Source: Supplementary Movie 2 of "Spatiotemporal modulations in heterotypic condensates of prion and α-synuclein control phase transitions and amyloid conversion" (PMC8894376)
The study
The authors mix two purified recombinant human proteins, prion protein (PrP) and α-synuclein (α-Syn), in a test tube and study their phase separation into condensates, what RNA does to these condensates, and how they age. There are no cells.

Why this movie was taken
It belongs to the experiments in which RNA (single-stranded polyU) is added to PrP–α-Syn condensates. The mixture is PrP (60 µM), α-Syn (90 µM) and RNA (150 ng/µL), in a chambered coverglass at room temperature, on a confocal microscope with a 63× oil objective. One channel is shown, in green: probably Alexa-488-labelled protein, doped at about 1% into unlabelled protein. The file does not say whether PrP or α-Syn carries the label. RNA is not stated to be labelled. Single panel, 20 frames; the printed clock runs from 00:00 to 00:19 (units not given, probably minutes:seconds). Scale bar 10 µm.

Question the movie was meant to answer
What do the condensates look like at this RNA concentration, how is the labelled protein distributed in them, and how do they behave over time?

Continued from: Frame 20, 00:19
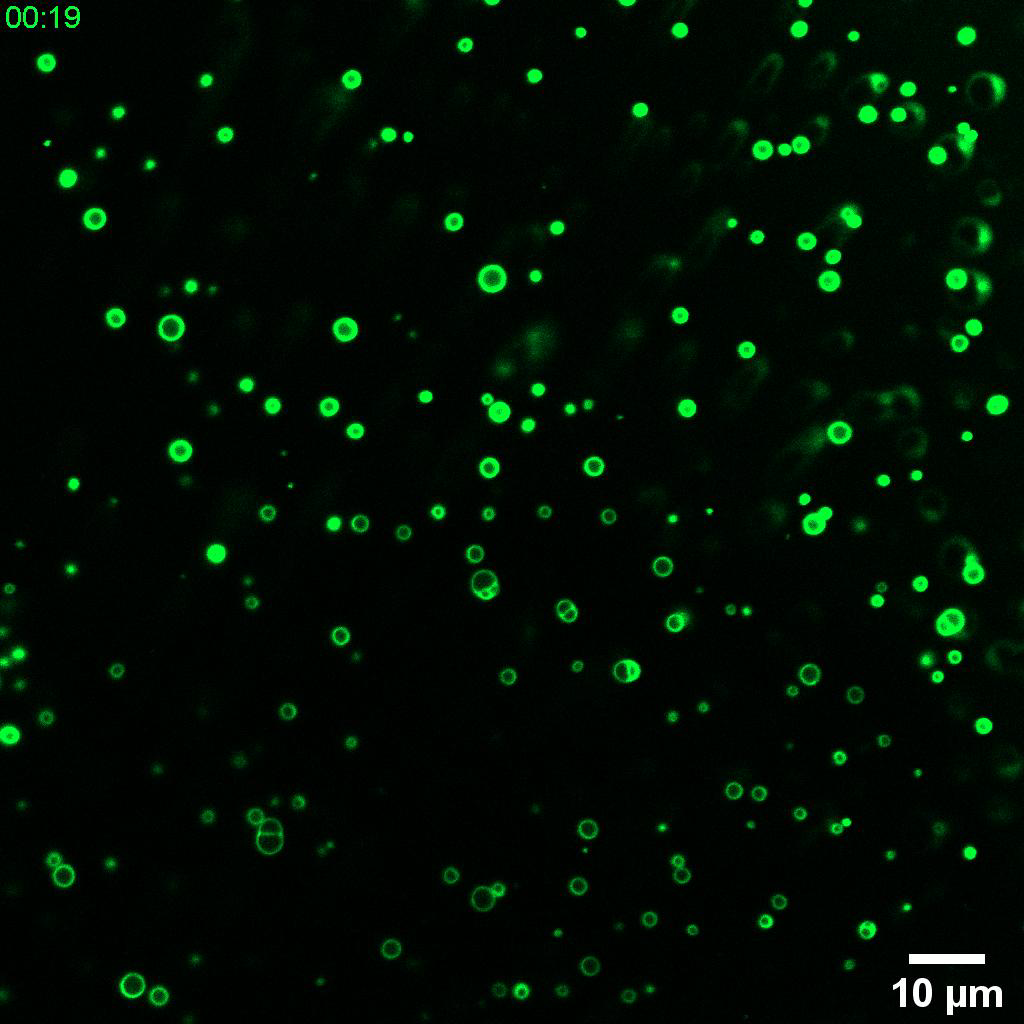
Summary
PrP and α-Syn probably condense through attraction between PrP's positively charged N-terminal region and α-Syn's acidic tail, and polyU competes for PrP. At this dose the mixture is already phase-separated at 00:00. Many condensates are protein shells around depleted lumens, and some contain several lumens divided by protein walls. Smaller ones often look evenly filled. The free bodies jostle in unrelated directions; their mean squared displacement grows in proportion to time and is about a third of that expected in water if the clock reads seconds.

Many contacts between separate condensates break. A thick-walled pair overlapping at 00:00 sits edge to edge at 00:06, overlaps again and has parted by 00:12. A large and a small body share one outline at 00:06, are apart at 00:09, touch again at 00:12–00:15 and are separate by 00:19, both with unchanged widths. A small filled body leaves its partner's rim at 00:07–00:09 and returns. Other contacts last: two small thin-walled shells meet larger ones by 00:03 and stay rim to rim to 00:19, probably by weak adhesion. Divided condensates turn as units with their walls intact. I saw no clear fusion, bursting or lumen filling. Surface charge, slow internal flow or gelation could each explain the resistance to merging. In the paper's Supplementary Movie 1, with less protein (PrP 30 µM, α-Syn 40 µM) and no RNA listed, droplets are evenly filled and merge within seconds to tens of clock units.

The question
The movie answers the question partly. It clearly shows the architecture: labelled protein is enriched in rims and septa and depleted in the lumens of many condensates, from 00:00 to 00:19. Single- and multi-lumen shells coexist with filled-looking bodies that may be true droplets or shells too small to resolve. Behaviour is clear only over 19 clock units, probably seconds: the shells diffuse, rotate, touch and either separate or stay side by side, and hollow forms persist. The movie does not show how the lumens formed, where the RNA is, how the unlabelled partner protein is distributed, whether the shells are fluid, or how they age. The companion movie differs in protein concentration as well as RNA, so the two together still cannot show that this RNA concentration causes hollowness.

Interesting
1. Wall brightness and apparent thickness vary by region and not simply with size. Bodies of similar diameter are filled or thick-rimmed in one area and thin-shelled in another, though a filled body stays near a thin shell from 00:06 to 00:19. Glass-bound bodies are most obvious on the thick-walled side, so the image plane may be tilted, with denser bodies settled near the glass. Uneven RNA mixing or different stages of hollowing could also explain it. I am fairly sure of the brightness pattern, less of the thickness because the brightest walls are clipped, and unsure of the cause; z-stacks and two-colour imaging with labelled RNA would test it.

2. Septa remain between lumens, one nearly straight throughout. This could be a liquid film balancing tension or a set gel, formed by arrested fusion or by several lumens nucleating in one condensate. That condensate turns by about 40° between 00:00 and 00:19 while the small shell touching it keeps its place, so the contact seems to slide or roll rather than bond rigidly. The septa are certain, their origin is not. Photobleaching septa and imaging during RNA addition would help.

3. Fixed, smeared bodies share one elongation direction and grow rounder toward the side where they look sharpest. The elongation is therefore probably mostly optical blur of shells stuck on glass below or above focus, rather than bodies sheared while wetting it. Confidence is moderate; refocusing on the glass or passivating it would test this.

